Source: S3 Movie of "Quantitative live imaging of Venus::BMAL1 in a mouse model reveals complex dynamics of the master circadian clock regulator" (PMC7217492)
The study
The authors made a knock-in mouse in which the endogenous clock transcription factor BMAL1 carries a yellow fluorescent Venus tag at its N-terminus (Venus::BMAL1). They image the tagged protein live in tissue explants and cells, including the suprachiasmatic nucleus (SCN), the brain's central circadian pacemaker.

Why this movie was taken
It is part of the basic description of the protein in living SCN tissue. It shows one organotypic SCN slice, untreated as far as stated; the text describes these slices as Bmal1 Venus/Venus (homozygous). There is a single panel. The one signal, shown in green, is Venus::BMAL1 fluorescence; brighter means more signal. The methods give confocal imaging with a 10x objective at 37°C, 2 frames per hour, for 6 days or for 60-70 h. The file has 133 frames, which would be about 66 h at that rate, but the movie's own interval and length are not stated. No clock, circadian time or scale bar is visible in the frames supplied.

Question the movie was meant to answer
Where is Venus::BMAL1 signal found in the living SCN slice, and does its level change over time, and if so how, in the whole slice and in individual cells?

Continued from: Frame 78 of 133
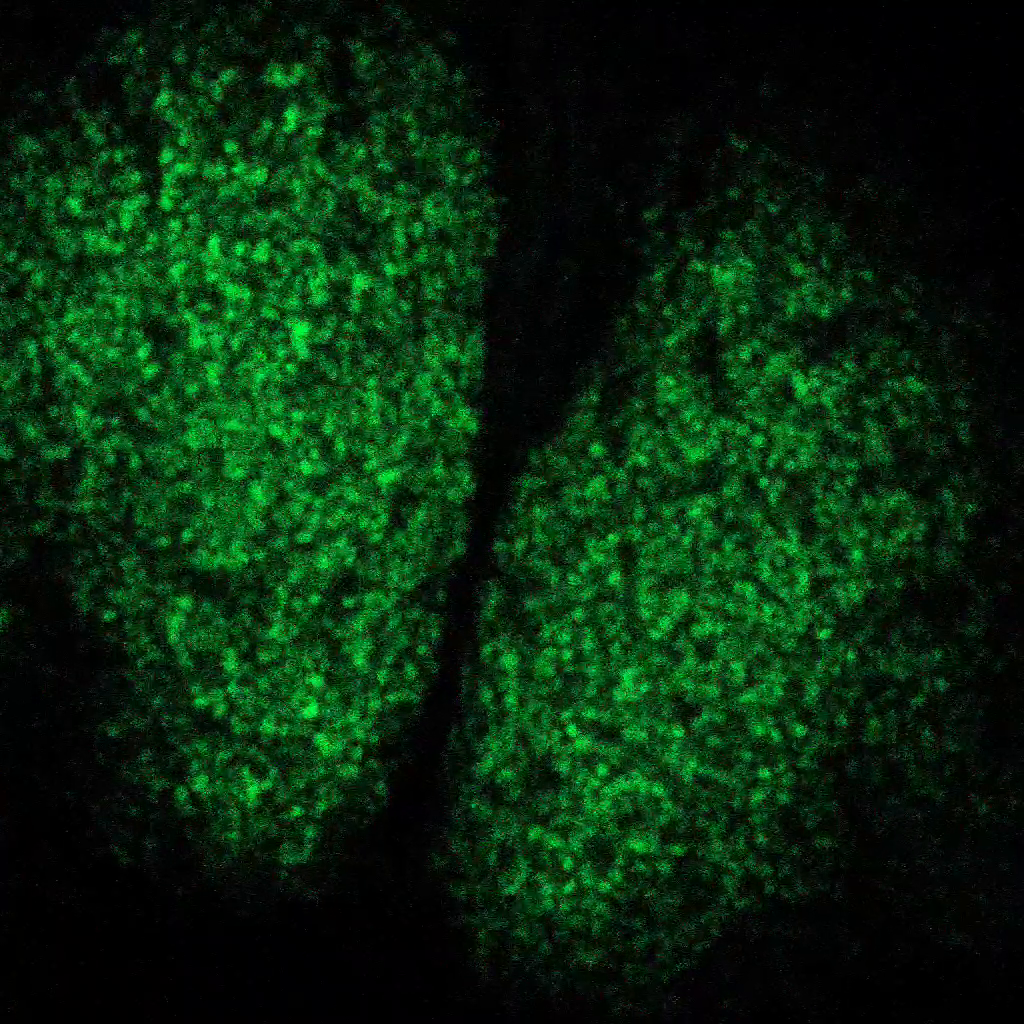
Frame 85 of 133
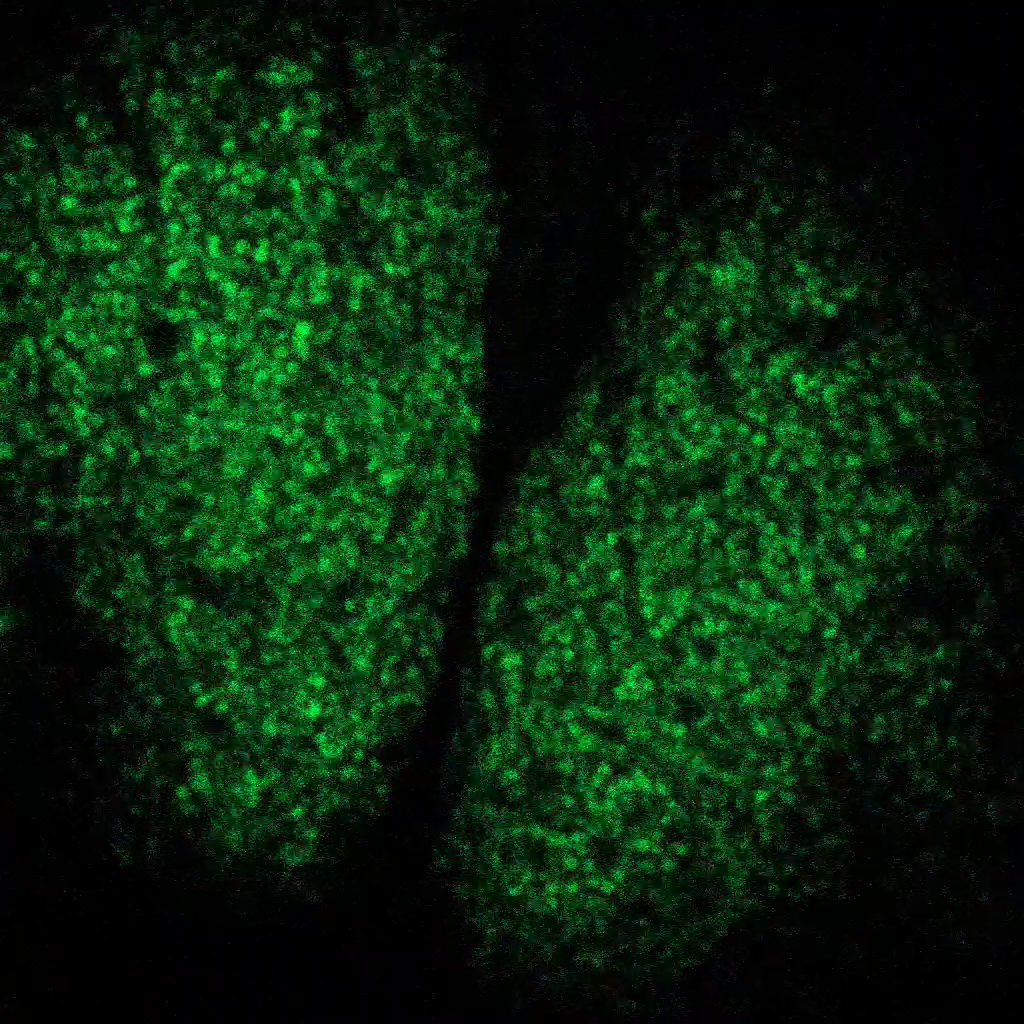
BMAL1 is clearly declining from its second crest, now about 42 h from the start if frames are half-hourly. Over these 3.5 h both lobes lose about 10%, in all their parts together, and they now stand some 17% below the crest at about 34 h. This is far larger than the frame-to-frame flicker of about 1%. Loss of the protein would again be outpacing synthesis. The first decline began after about 13.5 h, so a second fall roughly a day later fits a daily cycle.

The pair near the middle of the brighter lobe dims a little yet persists, so cells seem to be drawing down a lasting pool rather than clearing it. A BMAL1-poor gap beside them becomes more distinct, perhaps a capillary space or unlabelled cell body. Its gradual emergence suggests slight tissue settling or focus drift, which could also contribute to the dimming.

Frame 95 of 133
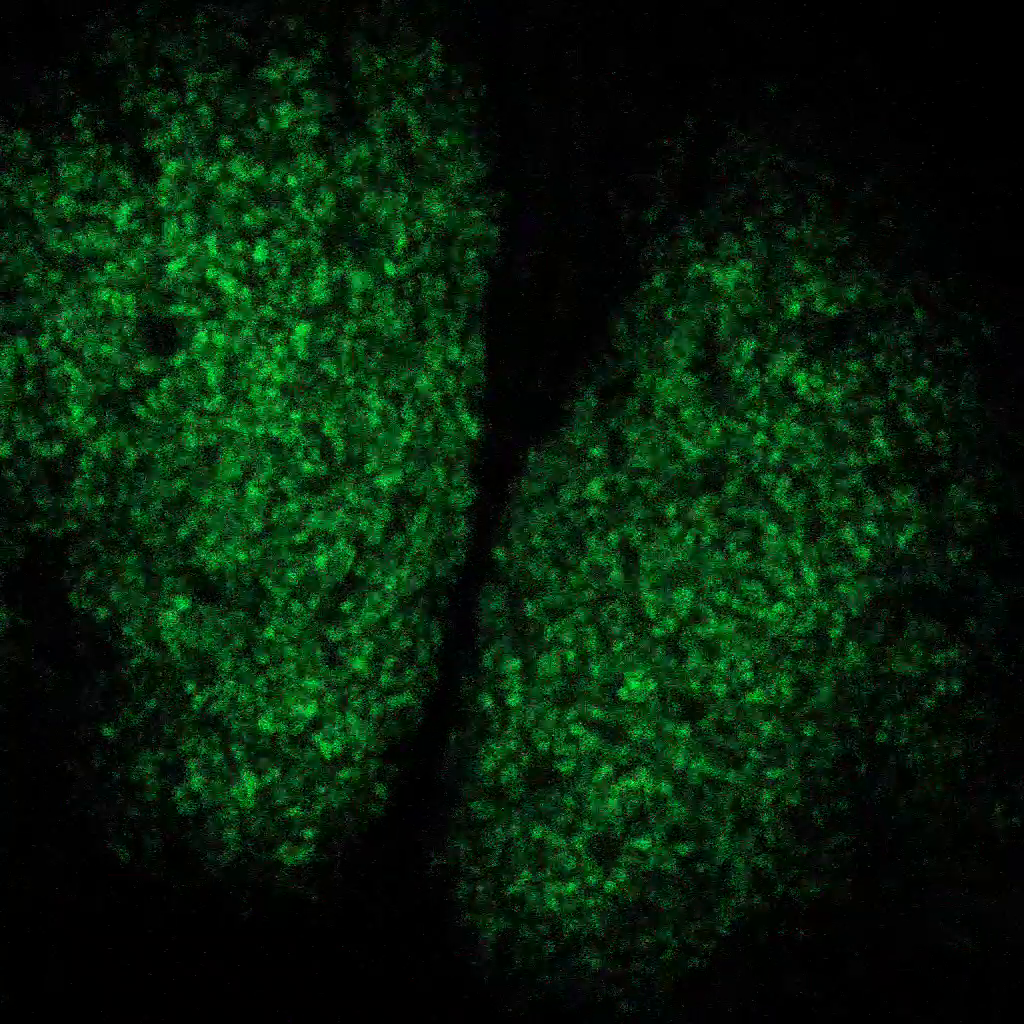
BMAL1 continues to fall from its second crest in both SCN lobes, now about 47 h from the start if frames are half-hourly. The loss is gradual over these 5 h, with no step or wave, and becomes clearest late. It shows best in the upper and middle parts of the brighter lobe, while cells near that lobe's ventral tip hold up better. This second decline, about a day after the first, strengthens the case for a shared daily rhythm in protein level, with loss again outpacing synthesis, probably after Bmal1 transcription has been repressed.

The fall remains partial: the pair near the middle of the brighter lobe dims but persists beside the same BMAL1-poor gap, so most cells seem to keep a substantial pool. Those stable landmarks argue against a large focus shift, although bleaching may add to the dimming and compression makes the latest single-cell losses unreliable. Another recovery would separate a second trough from steady signal loss.

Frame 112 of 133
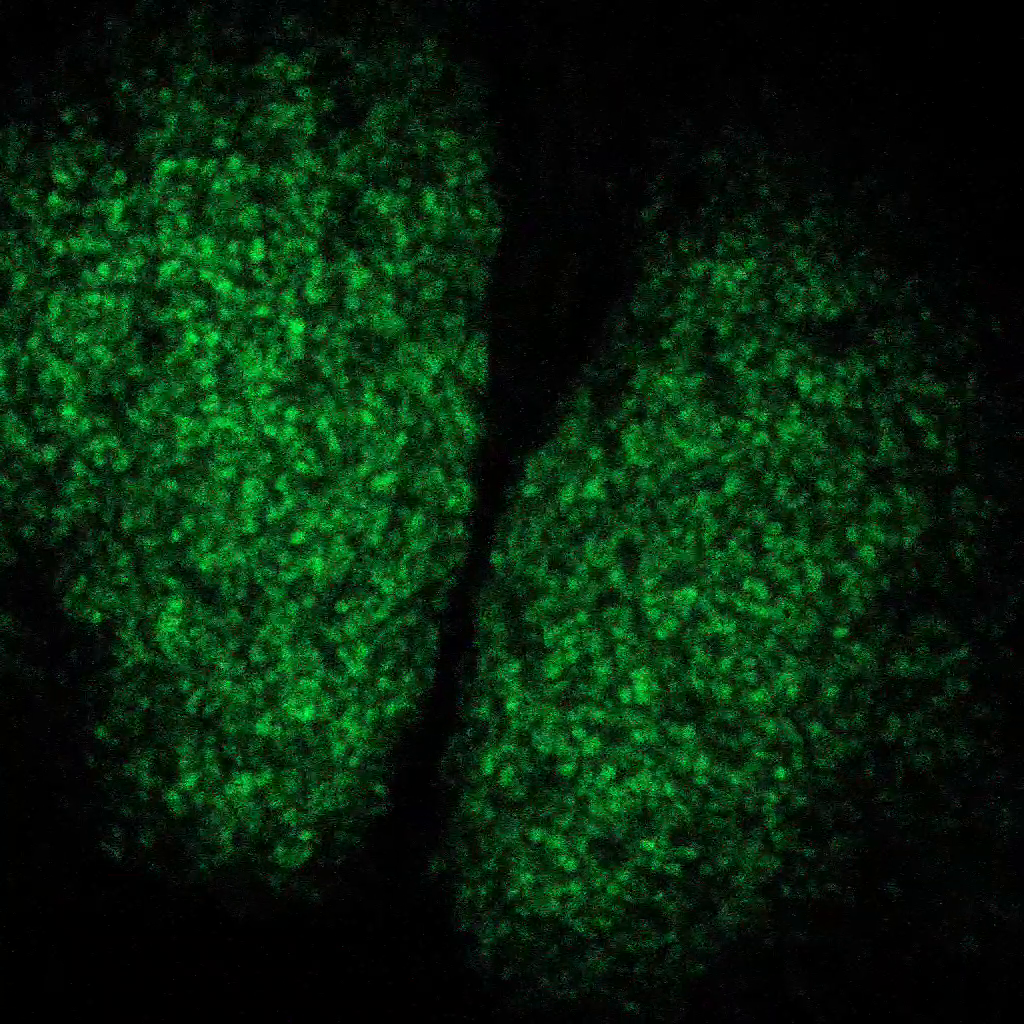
BMAL1 passes its second trough near frame 97, about 48 h from the start, and is recovering by 55.5 h if frames are half-hourly. Both lobes stay low until about frame 100, then brighten steadily, regaining some 13-15% from the trough. The gain is clearest in the middle and ventral parts of the brighter lobe and weakest in its upper part. Synthesis would again be outpacing loss, about 25.5 h after the first trough near 22.5 h. A second recovery from nearly the same low level makes bleaching or steady decline an unlikely sole cause of the dips and strengthens the case for a shared daily rhythm on a high baseline.

The size of the gain is uncertain, because the BMAL1-poor gap in the brighter lobe partly fills and the lobe edges along the ventricle shift, so tissue movement or focus drift probably contributes. Some bright spots are therefore harder to match one to one, but clusters near the brighter lobe's ventral tip and in the other lobe's lower half persist. No wave or switching on of individual cells is evident.

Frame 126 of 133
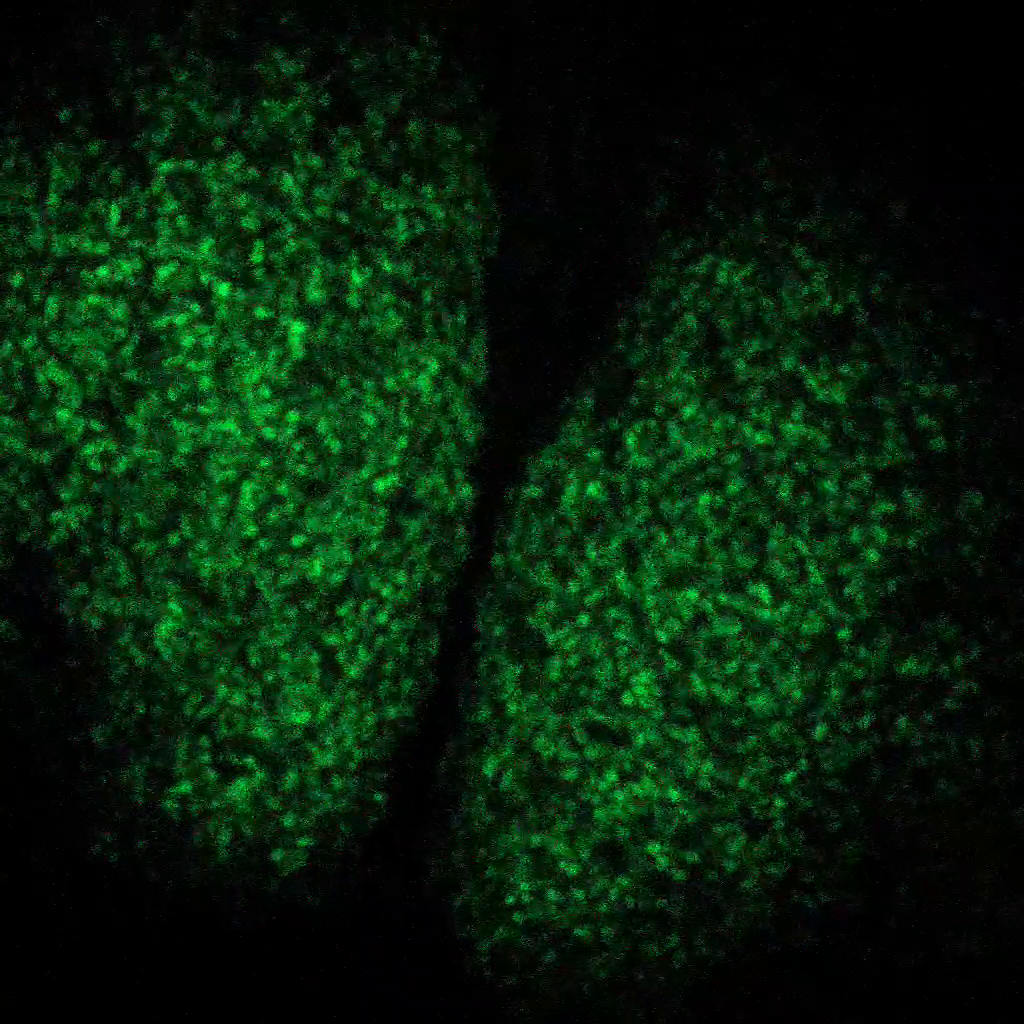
BMAL1 reaches a third, lower crest and turns down again, now about 62.5 h from the start if frames are half-hourly. Both lobes stay high from about frame 113 to 118, or 56-58.5 h, and then lose some 12-13% by the end of the interval. This crest comes about 23.5 h after the second, near 34 h, as a daily cycle predicts, but is some 14-18% lower. The lower crest could reflect damping, bleaching or cells leaving the focal plane.

The late darkening of the gaps and outer margins is therefore part of a fall across the tissue, strongest in the upper and most ventral parts of both lobes. Brighter cells dim too, by less than the dimmer ones, so the tissue is losing signal rather than moving BMAL1 into nuclei, although reduced out-of-focus haze may exaggerate the contrast. Loss of the protein would again exceed its synthesis. The brighter member of the pair near the middle of the brighter lobe keeps its level through this fall, and most cells still hold plentiful BMAL1.

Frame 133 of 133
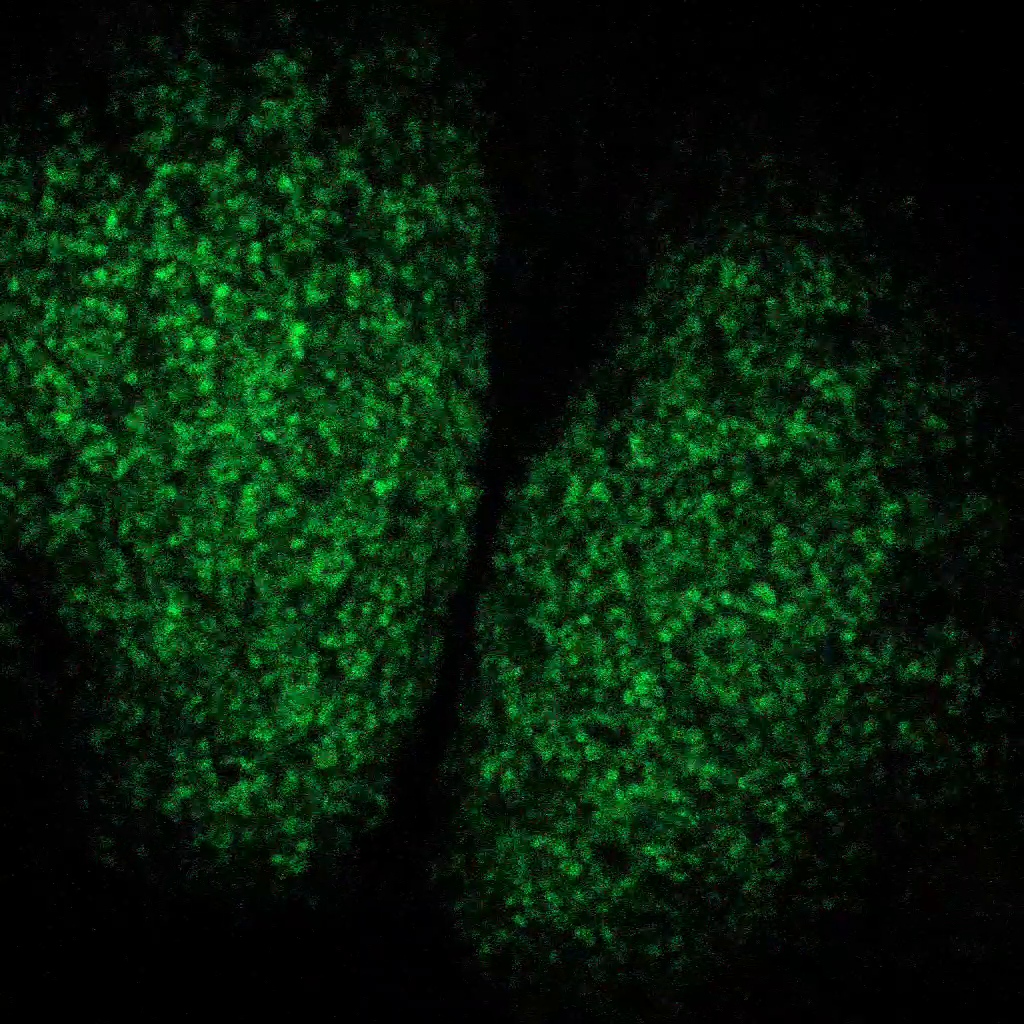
BMAL1 continues its third decline, reaching about 66 h from the start if frames are half-hourly. Over these 3.5 h both lobes lose a further 4-5%, mostly before about frame 131, after which the level roughly holds, some 17% below the third crest and close to the second trough. The loss is spread through both lobes and is largest toward their ventral tips. The brighter member of the pair near the middle of the brighter lobe is still easily found, though the slowly changing pattern makes its partner less certain.

Earlier declines began after about 13.5 h and 34-38 h, so this timing suits a daily cycle. Across the movie, BMAL1 stays abundant in both lobes and probably oscillates together with low amplitude, about a fifth to a quarter below crest at the troughs, as expected if rhythmic Bmal1 transcription feeds a slowly decaying protein pool. Many spots that can be followed rise and fall with the tissue, but light from cells above and below mixes in, so true single-cell rhythms and nuclear localisation would need higher resolution.

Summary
SCN neurons each run a molecular clock, and coupling keeps them together. From other work, BMAL1 with CLOCK drives Per and Cry, while REV-ERB and ROR make Bmal1 transcription rhythmic. The slice tests how far the protein follows.

BMAL1 filled both lobes throughout and rose and fell about once a day, with the lobes in step. Assuming half-hourly frames, it rose from the start to a crest near 13 h, fell about 17% to a trough near 22.5 h, and rose to a higher crest near 34 h. It then fell about a quarter to a trough near 48 h, reached a third, lower crest at 56-58.5 h, and was falling again at 66 h.

No cell I could follow lost BMAL1 completely. A slowly decaying pool fed by rhythmic synthesis would explain this. In other Venus::BMAL1 SCN slices the protein's half-life is about 48 h and its trough about 75% of its peak (PMC12218236). The second fall, 26% in 14 h, is a little faster than that half-life allows even with no synthesis, so display scaling, focus or faster breakdown must add to it. The first rise may include tissue settling, since frame 1 is dimmer than every later trough.

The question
Location is answered clearly at tissue level: BMAL1 concentrates in both SCN lobes, is sparse around them, and is nearly absent from the ventricle. Nuclear localisation is likely from the compact spots, and other work finds SCN BMAL1 strongly nuclear (PMC12218236), but it is not resolved here.

Change over time is largely answered. Frames 27, 69 and 113-118 (high) against 46 and 97 (low) show a shared rhythm on a high baseline, with a period near 24 h if frames are half-hourly. The changes far exceed the roughly 1% flicker. About two and a half cycles, tissue shifts and unknown display scaling leave period and amplitude approximate.

Single cells are partly answered. Most spots that can be followed rise and fall with the tissue, and about half show a clear daily wave, but at this resolution neighbouring and out-of-focus cells contribute.

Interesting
1. Neighbouring cells differ lastingly in BMAL1, and some bright cells stay bright for over two days. They could be distinct cell types, or neurons and glia, with different set points. The fine pattern changes little over 15 h but is mostly replaced over 60 h, so depth and slow tissue movement also matter. Cell-type reporters with z-stacks, or later immunostaining, would test this.

2. Cells beside the ventricle probably lead those at the lateral margins by about 1.5-2.5 h over the cycles, in mirror image in the two lobes. This is the direction of the SCN phase wave in other work, which leads dorsally and lags ventrolaterally (PMC12218236), and would reflect coupling that synchronises cells without making them simultaneous. Confidence is moderate, because the lobes spread outward during the movie. Drift-corrected single-cell traces from several slices would test it.

3. Faint strands in the dorsal ventricular cleft at frame 1 have almost vanished by frame 61, mostly while BMAL1 in the lobes was rising or high. Ependymal cells may have lost BMAL1, but bleached autofluorescence or the slice flattening is at least as likely. An untagged slice and an ependymal marker with z-stacks would distinguish these.

